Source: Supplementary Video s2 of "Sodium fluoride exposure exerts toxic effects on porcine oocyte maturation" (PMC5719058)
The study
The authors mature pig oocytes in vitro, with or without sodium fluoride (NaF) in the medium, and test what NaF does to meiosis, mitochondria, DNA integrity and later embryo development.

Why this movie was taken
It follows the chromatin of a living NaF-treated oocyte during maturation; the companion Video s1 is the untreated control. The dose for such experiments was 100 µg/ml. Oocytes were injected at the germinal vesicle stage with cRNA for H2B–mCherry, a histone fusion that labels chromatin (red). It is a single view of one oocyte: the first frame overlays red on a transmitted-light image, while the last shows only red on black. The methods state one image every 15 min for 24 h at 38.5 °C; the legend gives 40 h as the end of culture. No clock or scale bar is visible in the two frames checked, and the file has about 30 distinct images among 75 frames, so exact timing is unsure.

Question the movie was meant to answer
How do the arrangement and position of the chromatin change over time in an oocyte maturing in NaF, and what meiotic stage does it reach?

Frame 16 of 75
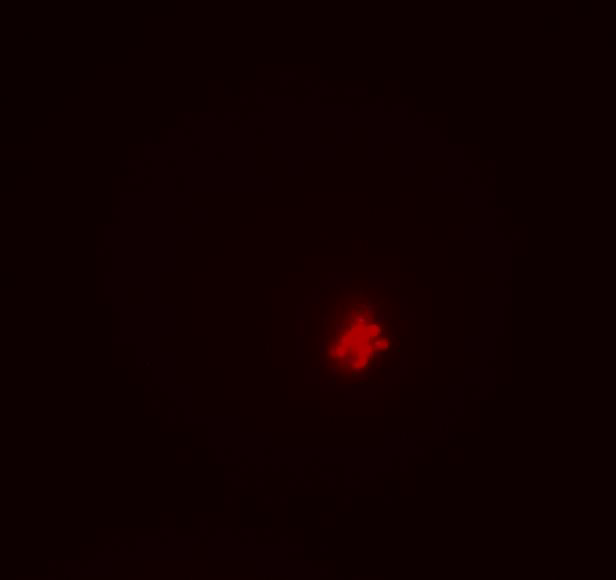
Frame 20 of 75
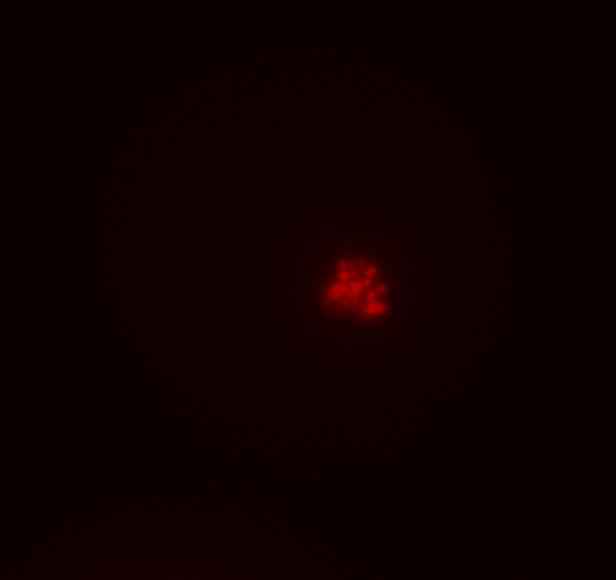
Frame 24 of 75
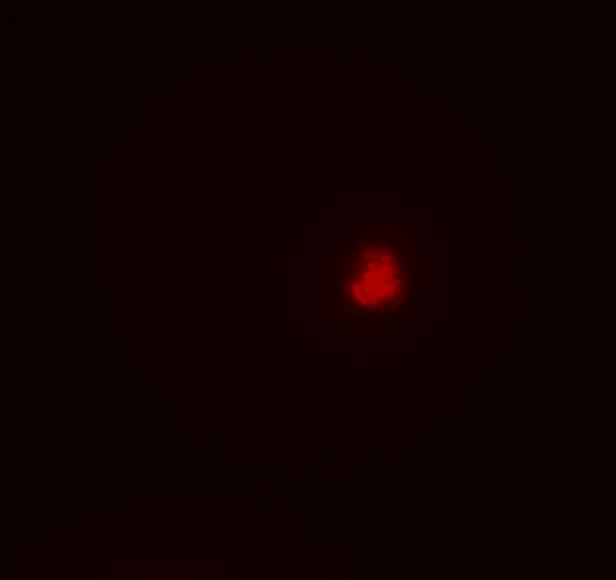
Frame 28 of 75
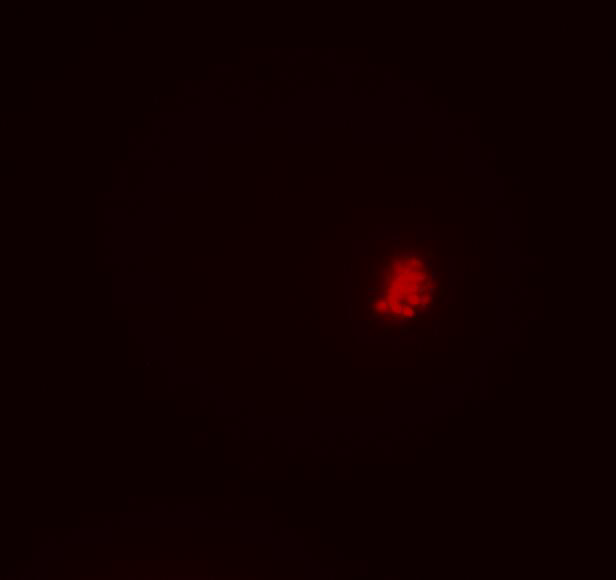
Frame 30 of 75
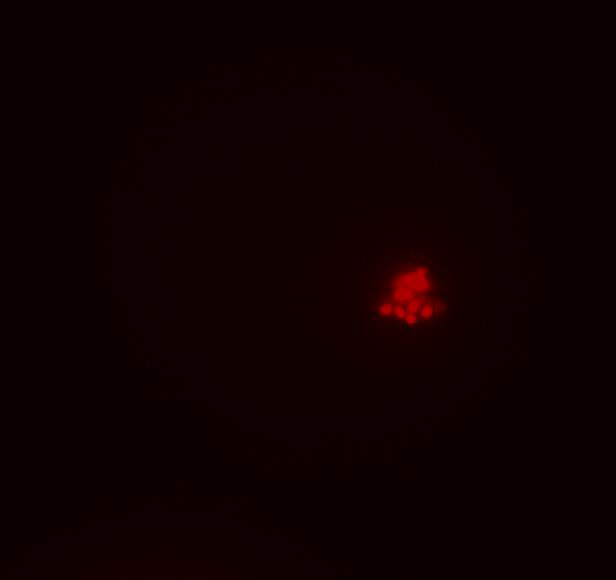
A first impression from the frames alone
Chromatin splits into two roughly equal sets inside the oocyte, then comes back together without a polar body. Recorded in my summary, not on these sheets (which end at frame 30): in frames 54-61 H2B-mCherry formed two sets of similar signal, up to a fifth of the cell diameter apart, and by 62-64 a single group again; no polar body was seen in the transmitted-light images. Established: anaphase I normally ends with one set expelled. Inference: homologs may have separated with failed cytokinesis and both sets then been recaptured by one spindle, giving an oocyte with all its chromosomes as dyads. Alternatively, a spindle may have split and refocused with bivalents intact. The background describes neither, and a static end-point image of a single group could be misread as simple meiosis I arrest.

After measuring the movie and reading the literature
Chromosomes part inside fluoride-treated egg, then rejoin
In the one filmed fluoride-treated pig oocyte, the chromosomes parted into two roughly equal groups, no polar body was seen, and the groups came back together, so this cell may have separated its chromosomes without dividing rather than stopping before division.

What cannot be tested comes first. There is one NaF oocyte, without tubulin, cyclin B1/securin, z-stack or spread. Whether homologs or intact bivalents moved apart is therefore inferred, and NaF as the cause is untested.

What is seen: in 1 of 1 NaF oocytes the H2B signal is one loose group up to frame 54. It parts into two sets in frames 55-62, up to 74 px apart (0.19 of the diameter), and is one group again from 63. The sets are roughly equal: connected masses give the smaller one 0.42-0.49 of the signal in 57-61 and fixed circles give the inner one 0.43-0.53 in 55-62. The gap falls to background and the sets travel separately, so this is not a tilted ring or focus change. No polar body is seen, though frame 57 has a small rim kink near the split axis that I could not measure.

The control oocyte (1 of 1) separates its sets by 0.19-0.21 of the diameter, but one set leaves in a polar body and they stay apart while readable. The NaF split matches it in spacing, and starts within 4 degrees of radial. One difference precedes it: the NaF plate lay 0.18-0.20 of a diameter from the rim, the control plate 0.10-0.12, in the direction of the paper's spindle-depth data.

I read this as anaphase I with failed cytokinesis and reunion, about 72% likely. The main rival, an MI spindle that split and refocused with bivalents intact, keeps about 18%: the chromosomes were never in a tight plate, NaF spindles are often abnormal, and my chromosome-size test came out uninformative. Evenness alone does not decide, since the control's sets measured less even. The paper's NaF spread with 31 chromosomes fits retention of polar body chromosomes, but it is another cell, is not 38, and abnormal counts were only about 9% of 58 spreads.

The paper shows the two sets in Fig 3d, '32h', without comment, and says the oocyte did not reach MII. The sequence is known: mouse oocytes lacking Spire1/2 go through anaphase, form no furrow, and fuse two spindles into one. What remains new is one possible example in a fluoride-exposed pig oocyte, and a caution that this cell should not be read as simple MI arrest. Spreads of NaF oocytes without polar bodies, counting bivalents against dyads, would settle it.

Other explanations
1. MI spindle split and refocused with bivalents intact: about 18%. For: chromosomes never form a tight plate beforehand; NaF MI spindles are often abnormal (33.6% vs 14.7%); rejoining follows easily. Against: single clean radial split, roughly equal sets, control-like spacing. Not excluded.
2. Polar body begun and withdrawn, partly out of plane: about 6%. For: small rim kink near the axis in frame 57. Against: both sets are inside the rim in every view and no protrusion is seen. This is a variant of failed cytokinesis.
3. Tilted ring or focus change: about 3%. Against: valley falls to background and the two sets travel separately to 74 px.
4. Splice, drift or display artefact: about 1%. Frames are distinct and the outline and neighbours hold still; the stage shift is later, at 70-71.
Cause is a separate, untested matter: NaF, injection, light exposure or a spontaneous failure cannot be told apart at n=1.

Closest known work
Nearest: PMC3128265 (opened). Spire1/2 co-depletion in mouse oocytes: anaphase I on time, furrow missing in 68% (n=90), two spindles after telophase that fuse into a joined MII spindle, diploid egg. Same sequence and deep spindle; differs in species, cause, and in having tubulin and numbers. Left as new here: one possible example in a NaF-exposed pig oocyte.
PMC6168559 (opened, a check, mouse): anaphase without migration or protrusion after cytochalasin D; rejoining not found in passages read. PMC3937256 (opened, a check, mouse): dominant-negative Aurora C, polar bodies begin and retract, polyploid oocytes. PMC4383420 (opened, a check, mouse): formin inhibitor, failed migration and cytokinesis. PMC5575893 (opened, a check, pig): Plk1 inhibition, held in anaphase-telophase I; rejoining not found in passages read. PMC4103861 (pig) and PMC3878103 (mouse) (opened): KIF20A inhibition, failed polar body, called MI or telophase I arrest. A search for fluoride and oocyte maturation returned no other fluoride paper.

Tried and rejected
Chromosome-size test (bivalent vs dyad): isolated spots hold a median 2.8% of signal before and 2.1% after, spreads overlapping (1.1-7.8%, 1.05-6.75%); uninformative. First rim tracer locked on to zona or granules; repeated with a narrow search, where only frame 57 failed to fit the rest (rim 180 px, depth 0.135), with granules inside the rim also traced at about 180 px in several other places. 2-means share as proof of equality: rejected, as single groups also give near-half shares; replaced by connected masses and fixed circles. Control shares by 2-means are less even (0.32-0.47 in 63-67), so evenness does not itself identify anaphase. In control frames 61-62 the two-set measure fails because 27-30% of the box is saturated; those frames were judged by eye. Total signal as proof that nothing was lost: rejected (220 at frame 53, about 200 at 62-65, dips with bright light). Hours not given: Methods, figure labels and 75 frames do not agree well enough.

